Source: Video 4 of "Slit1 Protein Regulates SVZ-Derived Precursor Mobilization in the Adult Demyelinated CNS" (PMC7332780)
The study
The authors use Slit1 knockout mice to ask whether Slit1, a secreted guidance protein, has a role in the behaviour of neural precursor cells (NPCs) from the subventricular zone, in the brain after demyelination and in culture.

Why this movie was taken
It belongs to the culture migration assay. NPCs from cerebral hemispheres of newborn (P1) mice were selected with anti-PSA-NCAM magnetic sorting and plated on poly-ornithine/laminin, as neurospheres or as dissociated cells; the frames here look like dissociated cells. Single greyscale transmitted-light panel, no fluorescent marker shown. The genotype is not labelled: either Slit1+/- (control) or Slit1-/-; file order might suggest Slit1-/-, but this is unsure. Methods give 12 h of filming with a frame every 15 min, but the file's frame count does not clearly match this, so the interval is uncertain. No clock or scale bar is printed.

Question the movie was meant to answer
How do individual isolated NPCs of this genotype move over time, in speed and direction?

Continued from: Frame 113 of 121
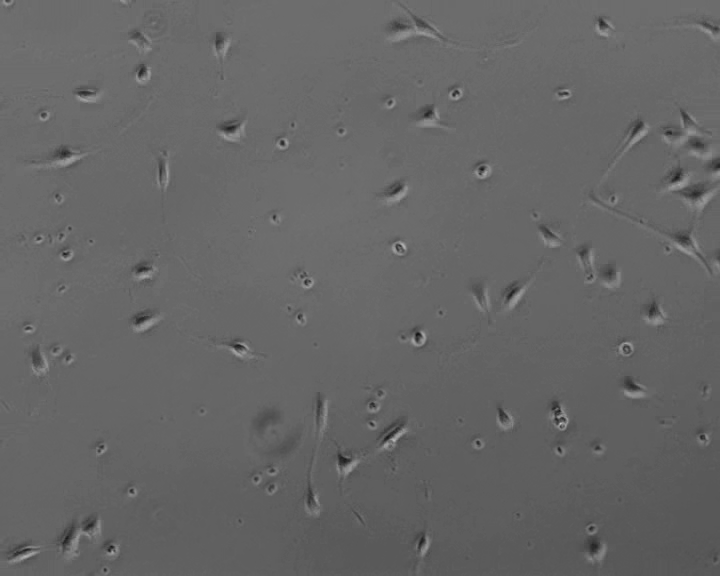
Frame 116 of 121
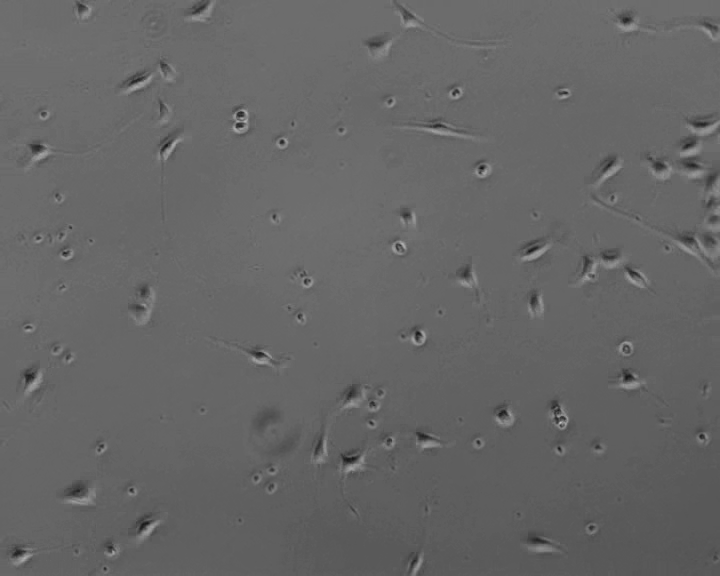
A precursor in the upper left stops migrating to divide: it withdraws its pointed edges, becomes a bright sphere, then a tight two-lobed body at almost the same site. The sequence fits mitosis reaching cleavage, although the daughters have not yet spread or parted.

Elsewhere, shape and travel again come apart. A three-pointed cell in the upper middle stretches into a long bipolar spindle with little soma movement, whereas a long-process cell in the upper right draws its soma down toward the spindle's tip as that process shortens, probably by nucleokinesis. The two spindles on the left keep their directions, trailing long processes.

The linked daughters continue to shift: the lower moves well up the path of their thinning link, while the upper curves away. This again favours following along a strand or retained adhesions, but only intermittently. The upper-right cluster loosens into more separate cells, and two cells left of centre meet, so contacts keep being exchanged.

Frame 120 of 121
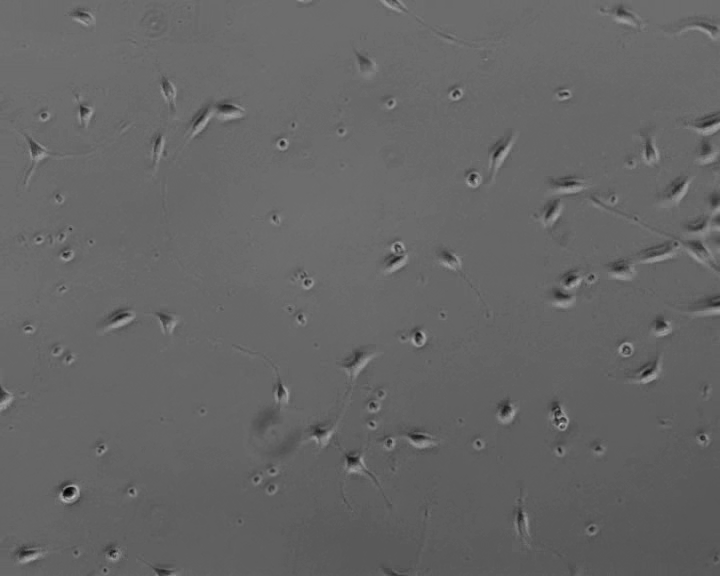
The precursors end the movie as they began, alternating among travel, contact and probable division. The two-lobed upper-left body is replaced by a flattened cell near its site, with a spindle touching it by the end. Daughters respreading is likely, but other migrants crowd the area, so I cannot assign both. At lower left, an elongated cell becomes a bright sphere, probably entering mitosis.

The long upper-middle spindle abruptly draws in its arms, travels to a round body and re-elongates beside it. That body shifts slightly, consistent with being pushed. Near the centre, a soma advances while its rear process tip stays put, so the process lengthens: rear adhesion outlasts forward movement. Another cell turns downward, trailing a kinked process along its old route.

The touching pair on the left separates, whereas the linked daughters in the lower middle stretch further apart, the strand between them still unbroken. Migrants gather again near the fixed rear tip and the soma of the large spindle, which supports repeated but temporary contact there. Without a labelled genotype or a control, none of this can be attributed to Slit1.

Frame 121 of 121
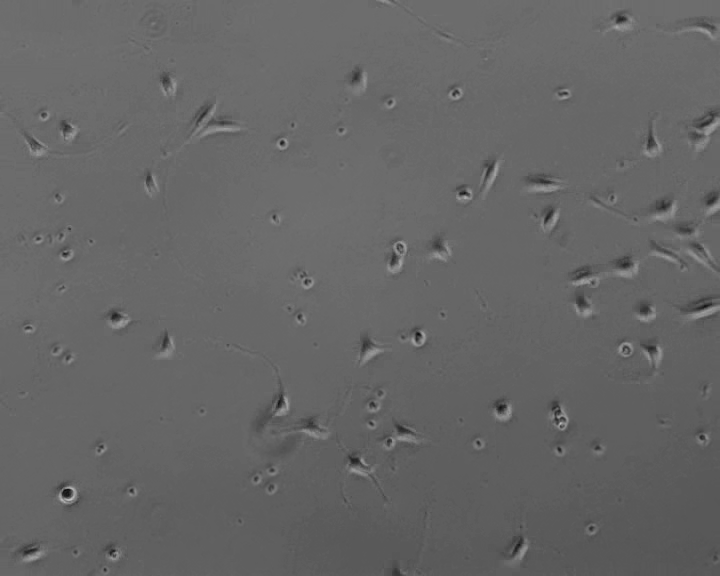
The precursors finish by letting go at the rear while leaving material behind. Near the centre, the cell whose rear tip had stayed put is now compact and slightly farther on, with only a faint fragment near the old tip, so most of the process has probably retracted and part has stayed stuck to the laminin. The linked daughters also lose their tether: the upper becomes compact, the lower lengthens sideways, and a short strand remains between them. In the crowded group, the long rear process of the large spindle is no longer continuous: its outer part stays fixed to the old tip while the stretch next to the soma has gone, so it has either been severed or thinned beyond view after lengthening as the soma advanced. The downward-turning cell, by contrast, still trails its kinked process.

The spindle beside the round body moves down and the body shifts with it, supporting pushing or attachment. The left-hand bright sphere remains undivided, so its suspected mitosis is unconfirmed.

Overall, these precursors travel intermittently and in no common direction, reversing, pausing and dividing, but the uncertain interval prevents absolute speed estimates.

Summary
These PSA-NCAM-selected precursors moved individually on laminin, apparently alternating between gripping, advancing and letting go. Known mechanisms would have integrins anchor the processes while actin extends the front and motors bring the soma forward; the movie shows only the resulting shapes. Cells were already attached at frame 1 and had moved several body lengths by frame 10. Compact cells turned often, while long bipolar cells were at first slower and more persistent (frame 25), though some later made large advances (frame 55). Process growth and soma movement were often separate (frames 10, 73, 116), and polarity could reverse (frames 96, 105). Contacts formed and loosened throughout; the clearest chain appeared by frame 105 and had come apart by about frame 113. Division interrupted travel: long cells rounded, split and respread (frames 16–26, 60–66, 75–81, three more completed by 96, another splitting at 116, and a probable one at 43–46). A late sphere was still undivided at frame 121. Many small round bodies never moved, which excludes drift, although a few bright ones were carried along by neighbours.

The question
The movie answers the question partly. It shows clearly that isolated precursors take individual routes, pause, and reverse (frames 96–105). Automatic tracks of moving cells (111 tracks, 1,489 steps) gave no common direction: the mean step vector was about 0.3 pixels against a median step of about 11 pixels, roughly a third of a cell-body length, with the fastest tenth above 24. Successive steps were only moderately aligned (mean turning cosine about 0.45), and about one in six turns was a reversal; broken tracks in crowded places make these figures approximate. Relative speed also differs within one cell: early bipolar cells crept at frame 25 but carried their somata well forward by frame 55. Two of every five frames are repeats, so the file holds 73 separate images. Twelve hours of filming would make them 10 minutes apart, while 15-minute steps would need 18 hours, so absolute speed cannot be given, and no scale is printed. Contacts and divisions also mean that many cells were not isolated throughout. The companion dissociated-cell movie, Video 3, shows similar motion without a strong shared direction, but with neither genotype labelled and one field each, nothing can be attributed to Slit1.

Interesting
1. Daughters respread along the mother's former process path (frames 60–66, 75–81). In one of these divisions the doublet was tilted from that path (frame 61), and in a third it lay across the mother's long axis (frame 83), yet the daughters lined up along it afterwards. Retained adhesions might therefore restore a migration axis after cleavage, as retraction fibres guide respreading in other cells (PMC7614879). I am confident of the divisions and moderately confident of the realignment. Test: label membrane and paxillin, measure daughter angles before and after respreading, and cut the strands with a laser.

2. Cells form brief lines and then trade partners, several times near the fixed rear tip of one large spindle (frames 96–110, again by 120). The spindle, probably a formerly stationary flat cell, meanwhile moves steadily away by about three cell-body lengths between frames 88 and 120, stretching its rear process until it breaks at frame 121. This could be a weak form of chain migration around a sticky site, but chance crowding is possible and my confidence in the chain is low to moderate. Test: compare contact durations with simulated random encounters, remove polysialic acid with endoneuraminidase, and identify the spindle by staining for doublecortin and glial markers.

3. Rear processes persist and some cells reverse along them (frames 96, 105), while others leave fragments behind (frame 121). Retained adhesions may act as a short-lived record of route. Reversal is clear; the mechanism is a guess. Test: image adhesions during reversals and vary laminin density.

